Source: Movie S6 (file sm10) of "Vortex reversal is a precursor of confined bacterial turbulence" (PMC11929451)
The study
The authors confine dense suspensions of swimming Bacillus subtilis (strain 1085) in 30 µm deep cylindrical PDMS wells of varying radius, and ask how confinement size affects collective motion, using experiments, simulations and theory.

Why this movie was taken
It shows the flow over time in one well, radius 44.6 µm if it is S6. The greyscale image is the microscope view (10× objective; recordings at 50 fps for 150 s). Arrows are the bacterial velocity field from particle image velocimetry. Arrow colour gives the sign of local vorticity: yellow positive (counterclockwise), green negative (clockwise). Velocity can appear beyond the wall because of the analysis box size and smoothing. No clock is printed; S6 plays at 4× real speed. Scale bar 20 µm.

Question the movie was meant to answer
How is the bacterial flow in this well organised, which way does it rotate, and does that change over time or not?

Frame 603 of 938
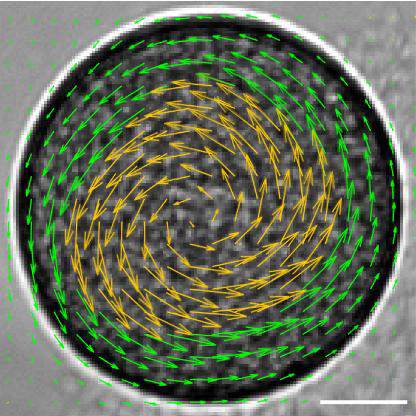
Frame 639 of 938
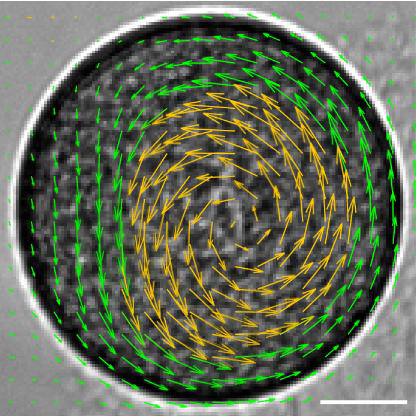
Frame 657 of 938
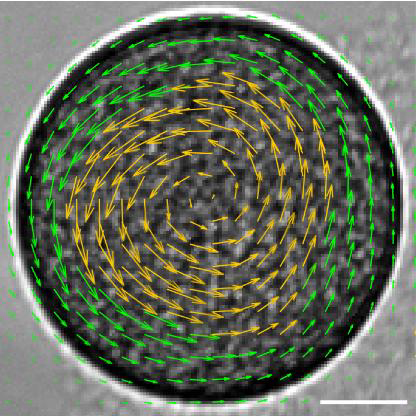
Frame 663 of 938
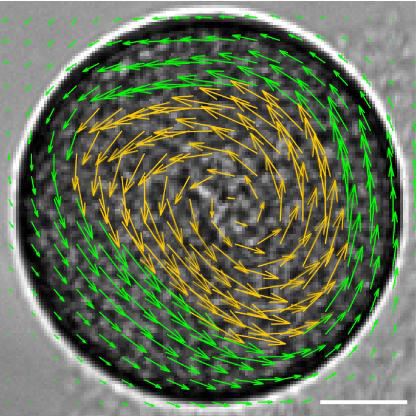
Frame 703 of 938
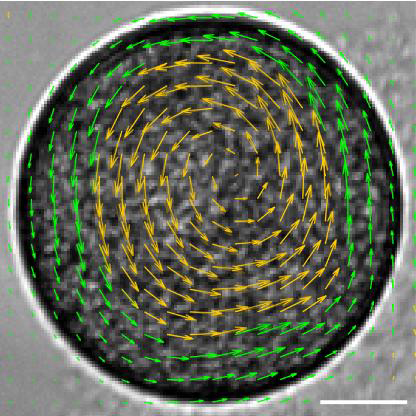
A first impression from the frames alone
The single vortex precesses in the direction the cells circulate. Seen: the displaced slow axis and the near-stalled wall sector opposite it travel round the well counterclockwise together. In the sheets the weak sector lies at the top in frame 616 and on the left in frame 639, a counterclockwise shift; the denser sampling in the notes gives roughly 2-5 s per turn if this is S6. The background describes handedness but no orbit of the axis. Inference: this may be a rotating one-lobed mode, with stream buckling displacing the axis and the wall flow carrying it round. It could be a weak precursor of the instability that splits the vortex in larger wells, or simply a bend carried along by the flow.

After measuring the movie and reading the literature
Off-centre bacterial vortex orbits with its own spin
In one small round well of swimming bacteria the single vortex is repeatedly pushed off centre and the displaced vortex drifts round the well in the direction it spins; in one reversing well the drift changes sense when the spin does.

Limits first. Only one steady single-vortex well could be tested, no steady clockwise well was available, and the cause was not tested. The published simulations of the reversing state go against the simplest link to the paper's theory.

The movie shows a dense suspension of swimming Bacillus subtilis turning counterclockwise in a small well for 150 s. The first reader saw the vortex displaced off centre, with weak flow at the opposite wall, and the whole pattern travelling round counterclockwise.

That is there. From arrows fitted in every kept frame, the displaced vortex moves counterclockwise in 15 of 15 ten-second blocks, with 4.85 times more counterclockwise than clockwise power and about 25-28 net turns. Yellow-pixel centroids, which need no fitting, agree; shuffled frames and symmetric surrogates do not. The named windows contain about 1.3, 0.3-0.5 and 1.2-1.3 turns. It is not a steady orbit: 70% of steps are counterclockwise and coherence is lost in about a second. The point of slowest flow follows only weakly and moves the other way in one named window.

In S7, where the vortex reverses, the orbit follows the spin in 14 of 15 blocks (correlation 0.93). This excludes a fixed optical or chiral bias as the sole cause. An unlabelled reversing well agrees in 16 of 17 blocks; an unlabelled multi-vortex well in 8 of 17, no better than chance.

The best reading is a damped, mainly one-lobed disturbance carried by the vortex's own flow. Simple carriage is incomplete: the rate (about 1.3 rad/s) seems faster than the mean flow and barely depends on spin, and in S7 the counterclockwise rate does not grow with spin. The two-lobed part is also one-sided. PIV smoothing and depth averaging limit any comparison of speeds.

The link to the splitting instability is doubtful. Excursions are larger when spin is low (r = -0.54), but in 2 of 2 published reversing simulations the one-lobed pattern drifts against the spin, and my re-simulation gives the same rate. A kicked steady vortex in the model drifts forward at R=4.8 and hardly at R=5.2. My noisy simulations decide nothing, and my grid and wall profile were my own choices.

The source text and SI passages, Figs 1 and 2 report spins and mode energies, not orbit sense or rate; Figs 3, 4 and the SI figure pages were not viewed. Four searches of open papers found no report. Precession of off-centre vortices is familiar in ordinary fluids, which tempers the novelty. The original 50 fps data over about 400 wells would settle it.

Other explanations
1. Jitter, PIV noise or arrow-fit artefact: excluded by shuffles, surrogates and the yellow centroid. About 2%.
2. Fixed chirality, tilt or optics as the sole cause: excluded by the reversal of sense within S7. A weak chiral bias is not excluded: CW drift is faster than CCW drift in S7 and sm02. About 3%.
3. Precursor of the model's three-mode instability: excursions at low spin fit, but the simulated reversing states drift against the spin (about -0.13 rad per frame at positive, +0.12 at negative spin), and my re-simulation of Eq. 3 gives the same -0.12 to -0.13, so the display is not mirrored. About 15%.
4. Precession from a wall that lets fluid slip more than the model's v=0, omega=0: prograde, untested. About 10%.
Model check for a steady vortex: a kicked vortex creeps forward, 1.71 rad in 20 units at R=4.8, 0.09 rad at R=5.2; so slow prograde drift is not foreign to the model. My noisy runs lost the stable vortex and decide nothing.

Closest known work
Nearest: PMC11929451 (source, opened). Same: same wells, m=1 decomposition, off-centre snapshots, simulated m=1 patterns. Left as new: the sense of the m=1 orbit, its rate, and that it follows the spin; also its opposition to the simulated reversing states. PMC6203773 (opened, keyword passages): B. subtilis vortex lattice between pillars; spins, persistence and velocity fluctuations, no orbit of the vortex centre in those passages. PMC5095218 (not opened; opening of abstract): confined semen in an annulus with rotation oscillations. PMC9637202 (not opened; opening of abstract): confined active nematics. Precession of off-centre vortices in round domains is familiar in general fluid dynamics (established knowledge, not searched). Four queries in open papers only, so absence is weak evidence.

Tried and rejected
Slowest-flow point tracking: too noisy. Grey-image centroid as a null: contaminated. Noisy simulations at R=5.0-5.2: 8-18 spin reversals, inconclusive. Mirrored simulation display: rejected by my own simulation. Tests needed but not run: a steady CW well; many wells across radii; 50 fps velocity data (decoded frames are 0.28-0.32 s apart); reversing-state simulation at lambda about 4.2 and with other wall conditions. File numbers do not match captions; sm02 and sm13 remain unlabelled.

